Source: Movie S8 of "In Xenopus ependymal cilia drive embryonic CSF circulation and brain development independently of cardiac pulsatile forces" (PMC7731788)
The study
The authors use optical coherence tomography (OCT), a label-free cross-sectional imaging method, to follow the brain ventricles and cerebrospinal fluid (CSF) in living Xenopus tropicalis embryos and tadpoles, and test what the heart and cilia contribute to CSF movement.

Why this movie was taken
A stage 46 control tadpole, held in agarose, was imaged before (left column) and after (right column) the heart was dissected out with a fine needle; re-imaging followed 25-30 min of recovery. Row 1: mid-sagittal grey-scale OCT of the ventricles; bright specks in the dark fluid space are endogenous particles that serve as flow tracers. Row 2: the same view as a temporal colour map, in which colour encodes frame time, so moving particles leave coloured trails. Row 3: OCT of the dorsal cardinal vein, filmed to check blood flow. Row 4: its temporal colour map. Scale bars 50 µm (ventricle panels). The printed number (000-199) appears to be a frame counter; the real frame interval is not given.

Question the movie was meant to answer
How do CSF movement, ventricle shape and size, and blood flow in the vein compare before and after heart removal?

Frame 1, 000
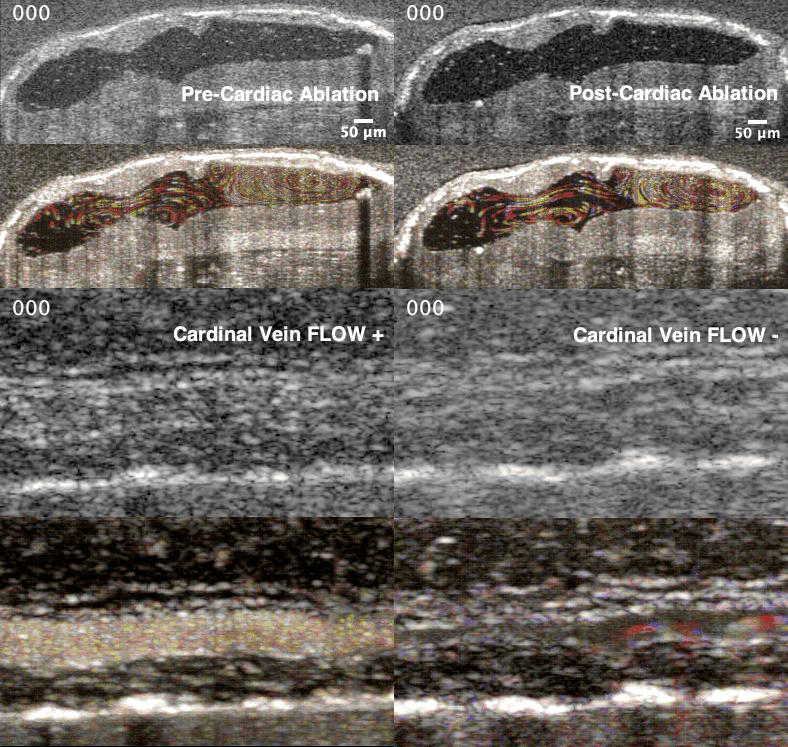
The tadpole's brain is built around a chain of CSF-filled ventricles lined by neuroepithelial and ependymal cells. Cut along the midline, the forebrain cavity leads through a narrow passage into the wider midbrain ventricle, then past the midbrain-hindbrain fold into the long hindbrain (fourth) ventricle under its thin roof. In Xenopus and zebrafish, motile ependymal cilia are known to push CSF along the walls, while the heartbeat may add to CSF movement. Removing the heart tests how far CSF movement, and the ventricles' shape, depend on cardiac output.

The temporal maps already summarise motion over time, and they show CSF circulating in both states. Particles trace closed, nested loops in the hindbrain, and swirls and streams farther forward, with fewer trails at the forebrain end. This organised pattern persists without the heart, which fits a local driver such as cilia, though cilia are not resolved here. The ventricles remain open, with a midline area of about 0.09 mm² in both views, so 25-30 min without a heart has not collapsed them. Only the forebrain-midbrain passage differs clearly, about 40 µm high before and 65 µm after, which could be tissue relaxing or a different section plane.

The vein behaves differently. Before surgery, blood cells fill its lumen with fine, mixed temporal speckle, as expected when fast-moving cells change position every frame. Afterwards the lumen is mostly static, with a few coloured patches that probably mark residual blood drift. Speeds cannot be judged from this frame.

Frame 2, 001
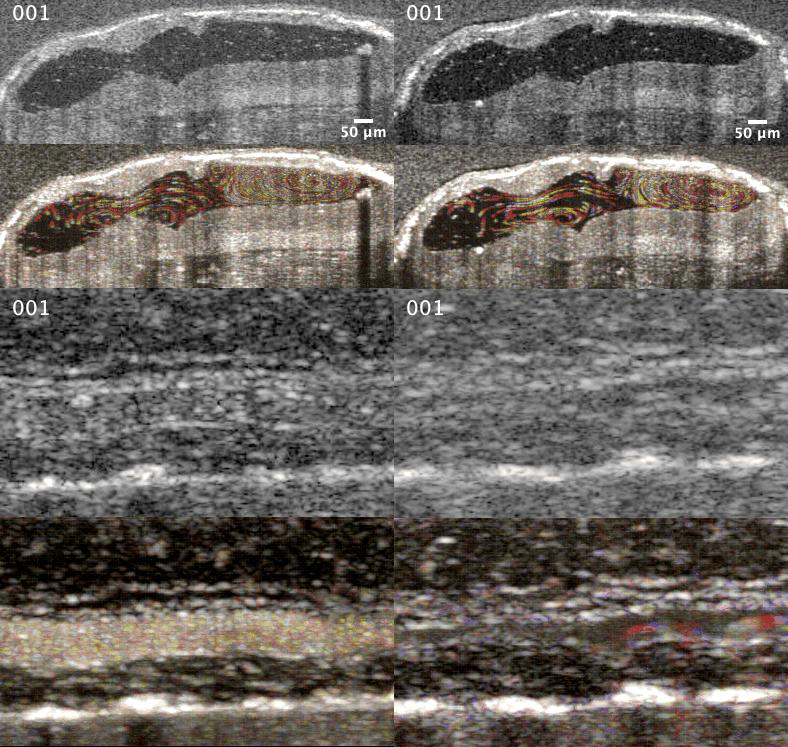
In the intact tadpole, the heart keeps blood cells streaming through the cardinal vein. Within this single frame step the lumen's grain does not stay in place, yet much of it reappears farther along the vessel, displaced in one direction by about one-twentieth of the imaged length, while the strands along the upper wall do not move. A bright group of cells just beneath that wall is carried the same distance. After heart removal, the texture across the vein and surrounding tissue largely carries over in place, as expected if blood has nearly stopped. The tissue above the vein flickers about equally in both states, so that part is speckle noise rather than flow.

The ventricles keep the same outline in both states, with no visible pulsation of their walls over this step. CSF particles are present with and without the heart, but one step is too short to follow them reliably. The trail maps are fixed summaries and add no new evidence, so the case for heart-independent CSF circulation still rests on their loops.

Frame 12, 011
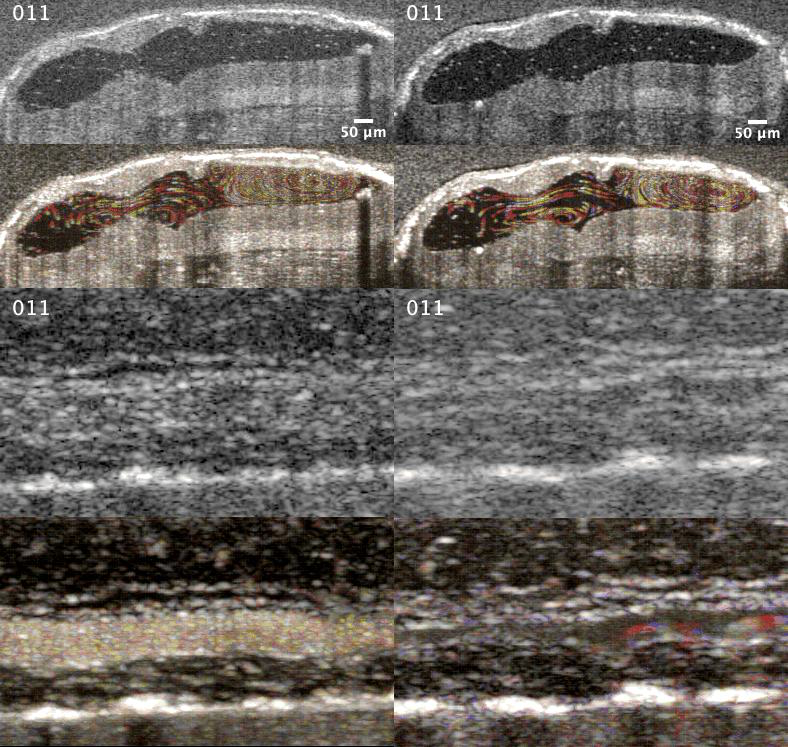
With the heart beating, blood cells stream along the cardinal vein in one direction, fast enough to cross about one-twentieth of the imaged length per frame. Their grain can be matched, displaced downstream, for two or three frames before cells leave the plane or regroup. The strands along the upper wall stay in place throughout, so this is flow inside the vessel and not tissue shaking. After heart removal, the banded texture across the vein persists in place over the whole interval, so bulk flow has probably stopped. The slow drift suggested by the trail map is not evident here.

CSF still carries particles in both states. In the hindbrain ventricle, those under the roof move toward the forebrain and those along the floor move toward the tail, a few micrometres per frame, so the loop turns the same way with and without the heart. The ventricle walls hold their outline with no visible pulsation, so particle movement continues without blood flow in the vein or any obvious wall pumping. That fits ciliary driving but does not prove it.

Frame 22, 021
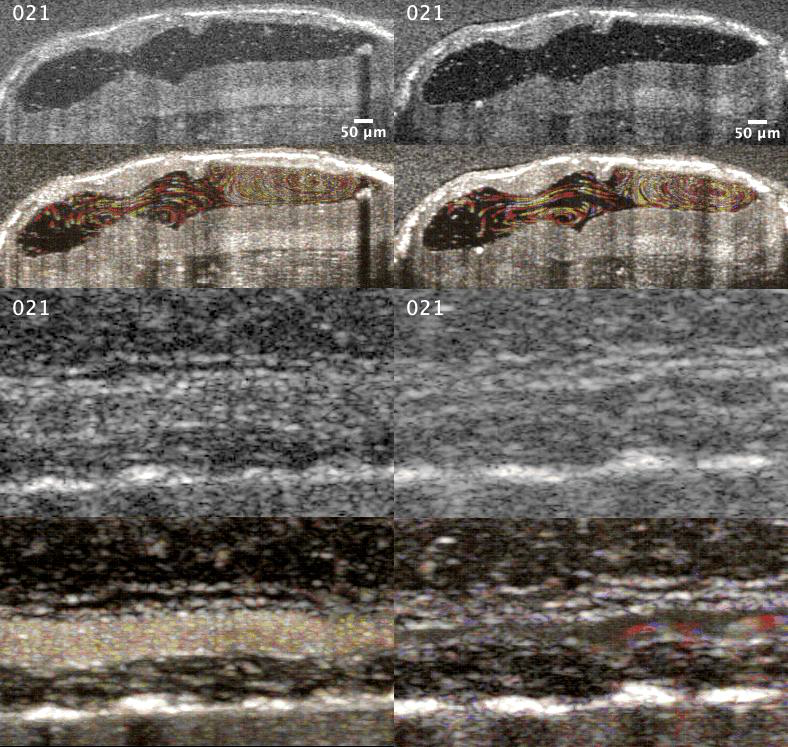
The ependyma probably still drives the CSF after heart removal: the specks again occupy new positions in the ventricles of both states, while the walls keep their outline with no visible pulsation. Leftover momentum cannot explain this, because viscosity stops flow in cavities this small within a fraction of a second, so something must be working continuously. Ciliary beating fits, as it runs on local ATP, and Xenopus tropicalis embryos without a heartbeat are known to reach swimming tadpole stages on diffused oxygen [PMC2786259]. Residual body or muscle movement is an alternative, though it would not readily produce the ordered loops already seen in the trail maps.

In the intact vein, blood cells keep streaming the same way between steady wall strands. They move fastest around 016 and then slow by about a fifth by the end, with no obvious change in vessel width. After heart removal the texture remains largely unchanged, consistent with stalled blood. The trail map also suggests a narrower lumen along part of this vessel, perhaps from lost filling pressure, but a different section plane could look the same.

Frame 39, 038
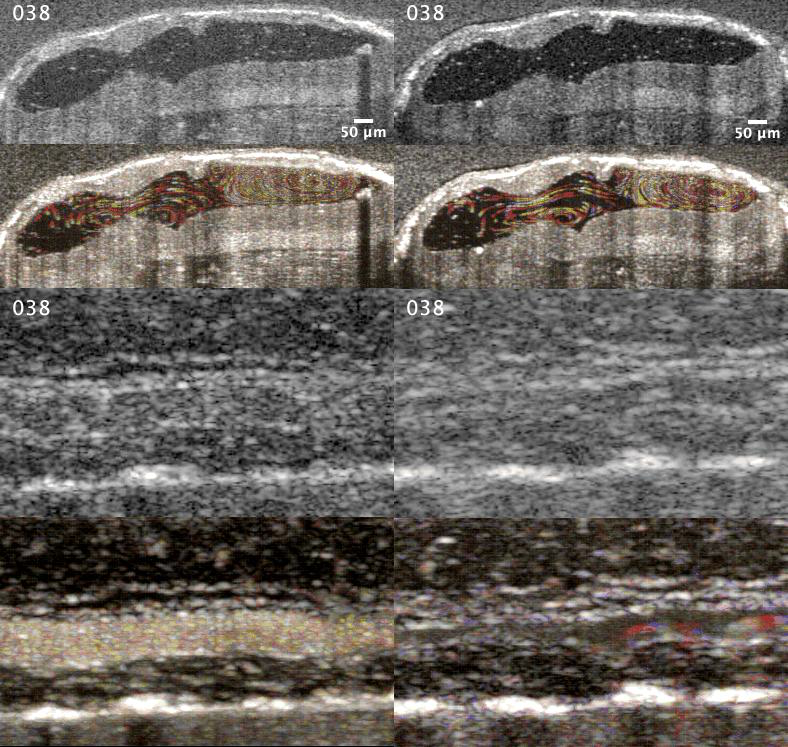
The tadpole's ventricles stay in a steady state before and after surgery: CSF tracer particles keep changing position, while the forebrain, midbrain and hindbrain cavities and the passage between the first two hold their outlines. The neuroepithelium therefore shows no sign of collapse or swelling without cardiac output, at least over this short stretch, and whatever moves the CSF, probably ependymal cilia, works without visibly squeezing the ventricle walls.

The intact vein does show a pulse. Blood cells slow to about two-thirds of their earlier speed around 028 and recover by 034, without ever stopping or reversing, as expected when the heart modulates venous return. The bright tissue layer beneath this vein flickers more than the matching layer after heart removal, whereas tissue above the two vessels flickers equally. Changing shadow and scattering from blood cells overhead explain this better than movement of the layer itself. The heartless vein still shows no clear flow.

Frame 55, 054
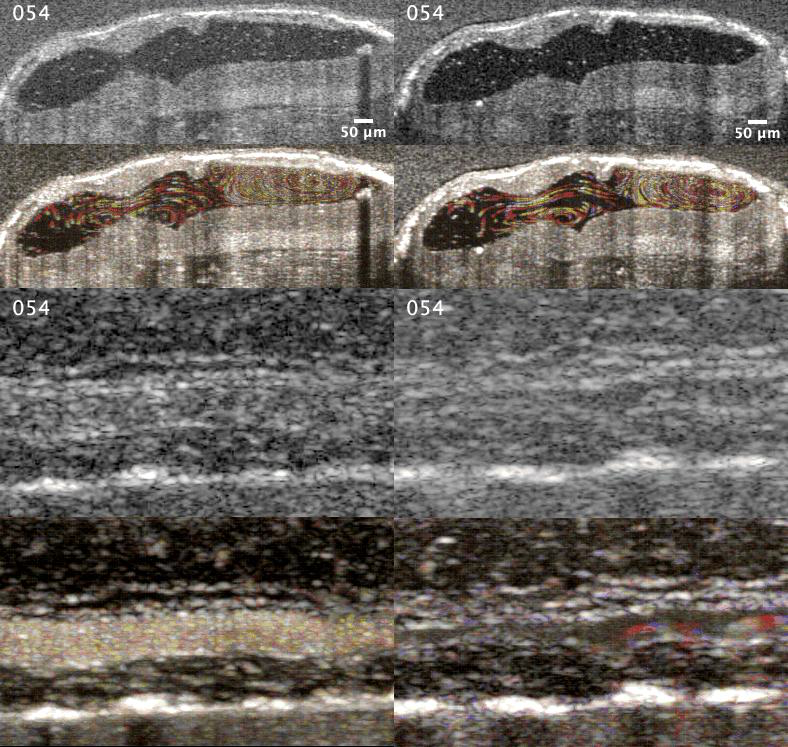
The CSF state is unchanged with and without the heart. Specks keep shifting within ventricles whose walls hold their outline, so a continuous driver is still at work after surgery, probably ependymal cilia. In the intact cardinal vein, blood cells keep streaming at close to full speed through the 040s and begin to slow toward the end, while the wall strands persist; after heart removal, the texture again largely carries over, consistent with stalled blood.

The fixed trail maps could suggest that something is lost. In the forebrain and midbrain, particle paths look short and jagged before surgery and form longer, smoother streams afterwards. Followed individually over the recording, however, particles in this region take paths of about the same straightness and net speed in both states, and show no clear back-and-forth motion at the beat-like interval of the venous flow. The smoother look afterwards may owe more to the wider forebrain-midbrain passage and darker fluid background in that view than to a missing heartbeat. A small cardiac contribution below this sensitivity remains possible.

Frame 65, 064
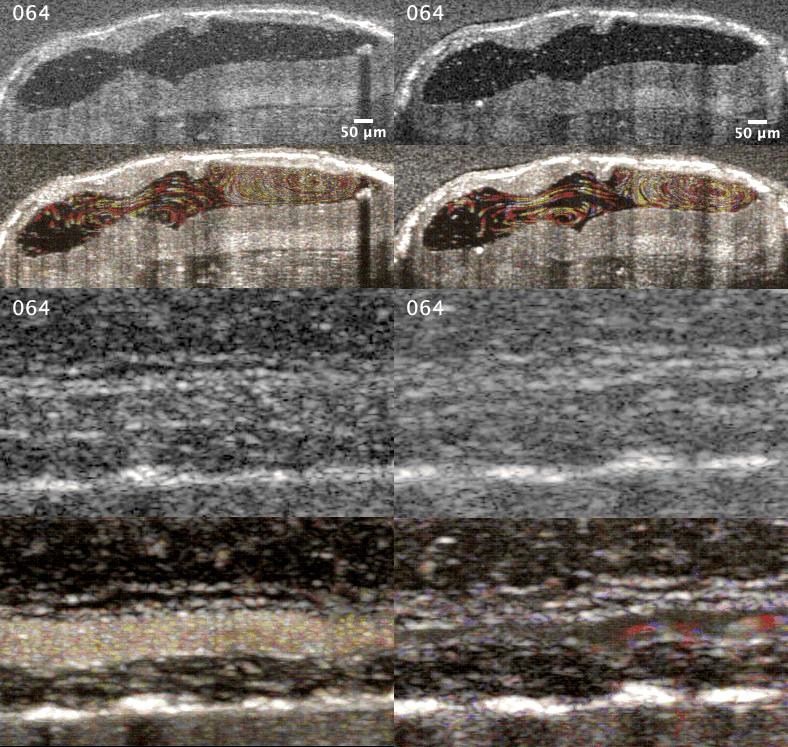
The heart's rhythm is now clearer in the intact vein: blood cells slow again around 058, about thirty frames after the previous slow phase, and regain speed by 064. They keep moving the same way throughout, so each beat modulates venous flow rather than starting and stopping it. The wall strands persist. CSF tracers change position inside ventricles of unchanged outline with and without the heart, so the driver, probably ependymal cilia, keeps working without cardiac output.

After heart removal, the vein's texture again largely carries over, so blood cells probably sit nearly still during this stretch. The fixed trail map need not conflict with that. The intact lumen mixes all times finely, as expected if cells are replaced throughout the recording, whereas the heartless lumen has a few patches dominated by one time. Those patches probably mark blood cells that lingered or shifted briefly, through settling, leakage from the cut vessels or slight body movement, rather than sustained circulation.

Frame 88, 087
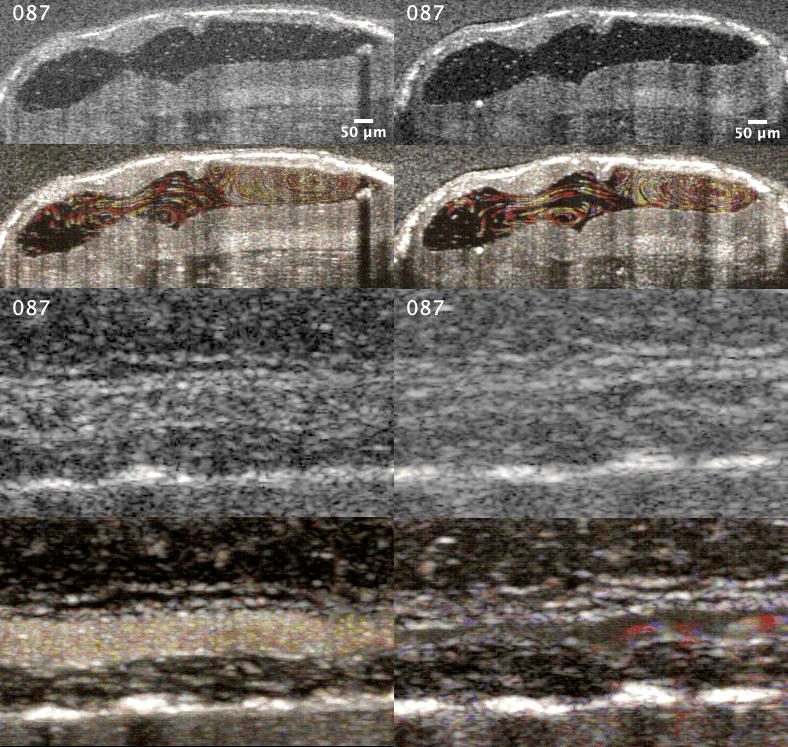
The ventricles keep their size without the heart, with CSF specks still shifting inside unchanged outlines. Such stable cavities suggest that the neuroepithelium is holding its fluid without arterial pressure behind it. Tight junctions limiting leakage, ion pumping that draws water in, and the stiffness of the brain wall could all contribute. In zebrafish embryos, circulation helps the ventricles expand fully, yet stopping the heart with a drug leaves gross ventricle shape unchanged for up to two hours [PMC4915066]. Keeping the shape for half an hour is likewise the less demanding test.

In the intact vein, blood cells stream on between steady wall strands, reaching their highest speed near 080 and slowing again by the end. In the heartless vein, the wall and the layer below are stable. The lumen texture differs slightly near the patches in its trail map, perhaps from a small shift of stagnant blood cells, but the change is too close to speckle flicker to count as flow.

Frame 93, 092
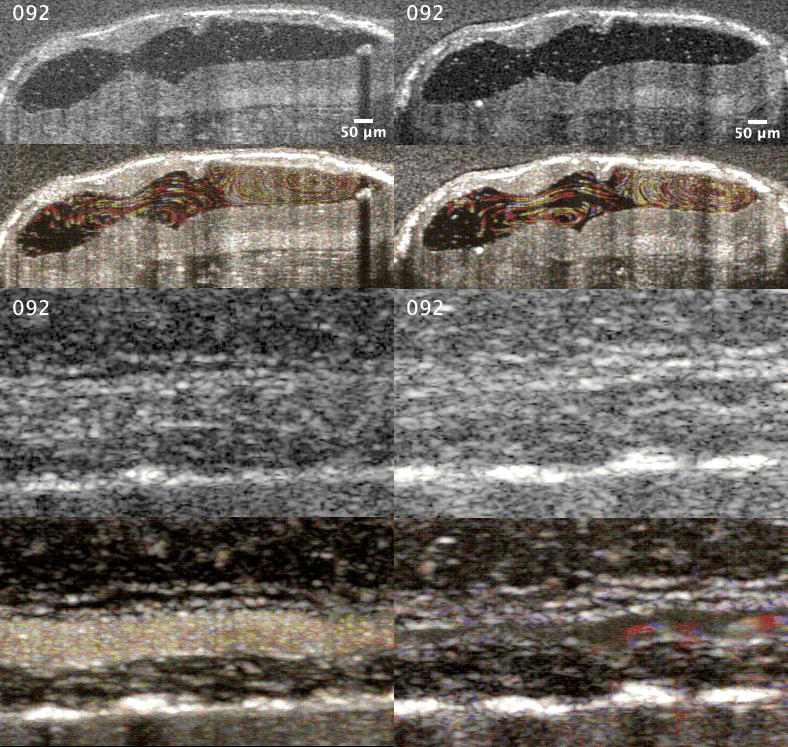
The blood in the heartless vein stays stalled. Its panel brightens at the end of this interval, but the vessel lumen, walls and surrounding tissue all brighten together while the strands and the layer beneath keep their positions. This is a change in image intensity or contrast, not returning blood cells, which would remake the pattern inside the lumen alone. With no pump to maintain a pressure difference along the vein, its blood has little to move it. In the intact view, blood cells pass through another slow phase near 091, again about thirty frames after the last, so venous return is still paced, probably by the heartbeat.

CSF specks continue to change position in both states, within ventricles of unchanged outline. The two fluids therefore still respond differently to heart removal: bulk blood flow appears to depend on the heart, whereas CSF movement has a driver that survives, probably ependymal cilia. This interval is too short to compare CSF speeds.

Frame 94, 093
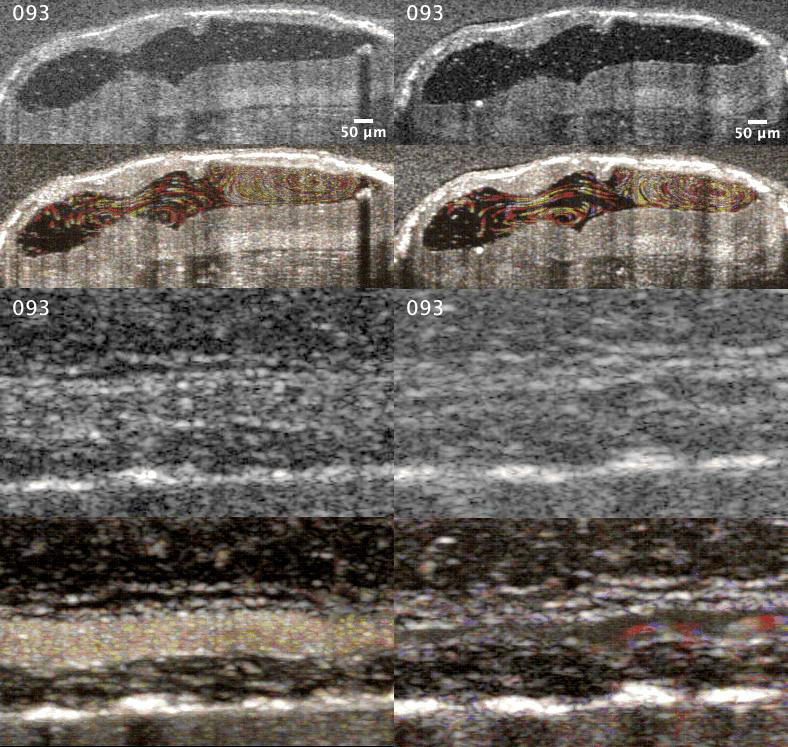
The blood in the heartless vein remains stalled. The brightening seen one frame earlier has already faded, and lumen, walls and surrounding tissue dim together while the wall strands and the layer beneath stay in place. The lumen's texture still matches the frame before the brightening as well as ordinary neighbouring frames match each other. No blood surge occurred, and the change that came and went was an imaging fluctuation.

In the intact vein, blood cells advance again within this one frame, though by a shorter step than usual because the flow is just leaving a slow phase; the strands and the layer below remain recognisable. The ventricles hold their outline in both states, and CSF tracers are still suspended in them. One step is too short to follow those particles, so the case for a heart-independent driver, probably ependymal cilia, is unchanged.

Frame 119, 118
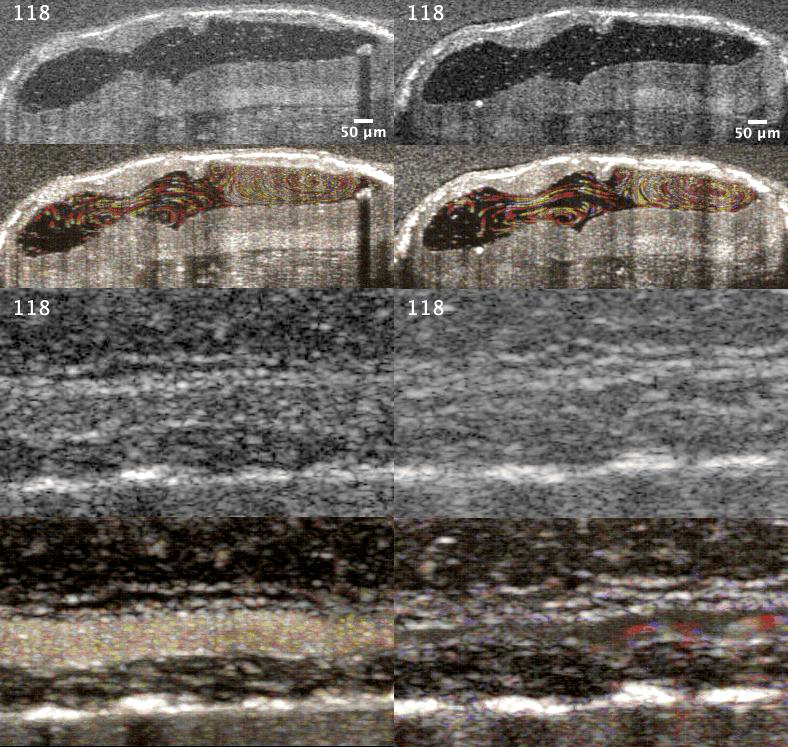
In the intact cardinal vein, the heart keeps pushing blood cells one way along the vessel. They recover from the slow phase near 091, run fastest around 110-112 and are slowing again by the end, while the upper wall strands stay in place. Short bright streaks recur along the lumen's deep side, lying along the vessel. They return at the same places rather than travelling with the cells, so they are mainly the deep wall of the vein, flickering as blood passes over it.

After heart removal, the wall strands and deeper layer again hold their positions and nothing sweeps through the lumen, as expected for stalled blood, although the soft contrast could hide slow drift. CSF specks are redistributed within unchanged ventricle outlines in both states, so a driver independent of cardiac output, probably ependymal cilia, is still mixing the fluid.

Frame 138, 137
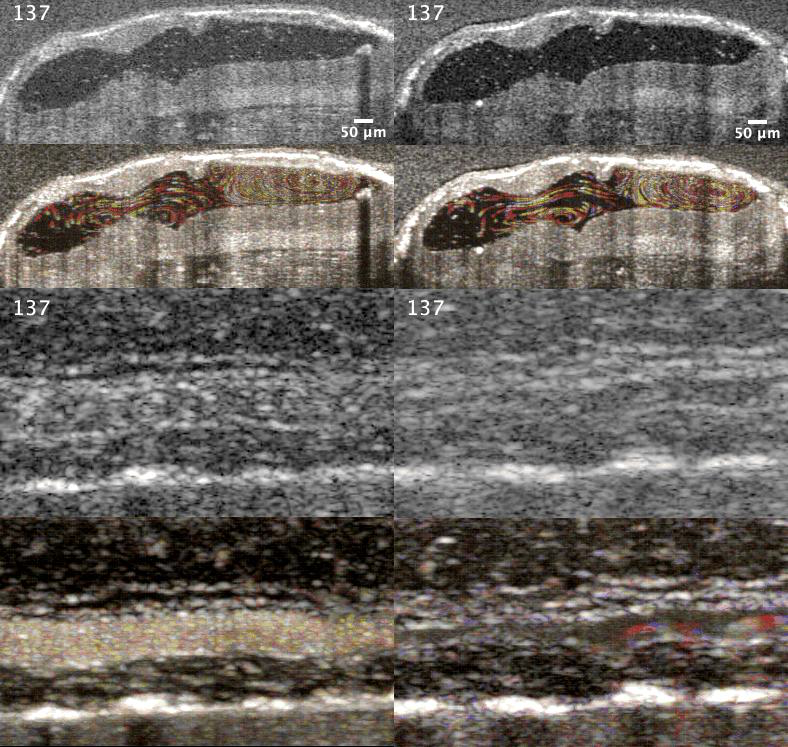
In the intact cardinal vein, the heart still drives blood through, and its rhythm shows again: cells slow to about two-thirds of full speed near 122, some thirty frames after the last slow phase, and are back to speed by about 127. Late in the interval the lumen carries more bright clusters than at the start. Blood is moving faster then, so slowing does not explain them; uneven spacing of passing cells is more likely. The streaks along the lumen's deep margin keep recurring in the same places, as the deep vein wall would.

After heart removal, the banded texture and deeper layer hold their positions. Late in the interval the largest patch of blood cells begins to creep along the lumen, moving over many frames less far than intact cells travel in one, while the wall beside it stays still. This is settling or leakage rather than circulation. CSF tracers again occupy new positions within ventricles of unchanged outline in both states, so a heart-independent driver, probably ependymal cilia, is still working.

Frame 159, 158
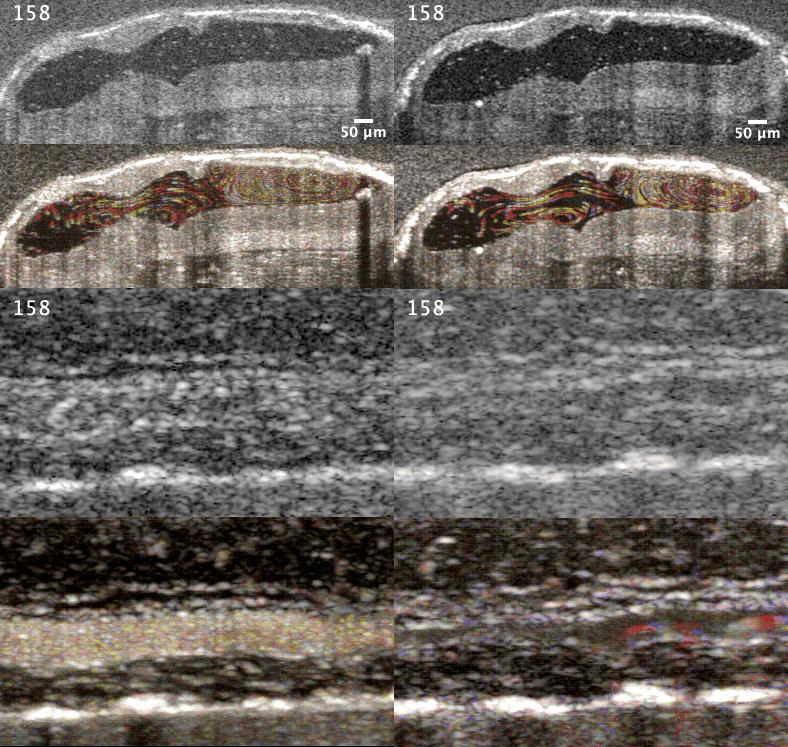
In the intact tadpole, the heart still pushes blood cells one way through the cardinal vein, with another slow phase near 152. A curved bright cluster at the end of the interval was already present one frame earlier, one flow-step upstream, so it is a loose group of cells being carried along. Streaks along the lumen's deep margin are strong early, then become fainter and broken, but they stay at the same depth and places. The trail map shows pale, steady strands along that edge too, which favours the deep vein wall over slow blood cells.

After heart removal, the vein's banded texture and deeper layer carry over, apart from the small creep of the stagnant patch, so blood remains stalled. CSF tracers are again redistributed within unchanged ventricle outlines in both states, consistent with continuing ciliary driving, though an interval this short does not give a reliable comparison of their speeds.

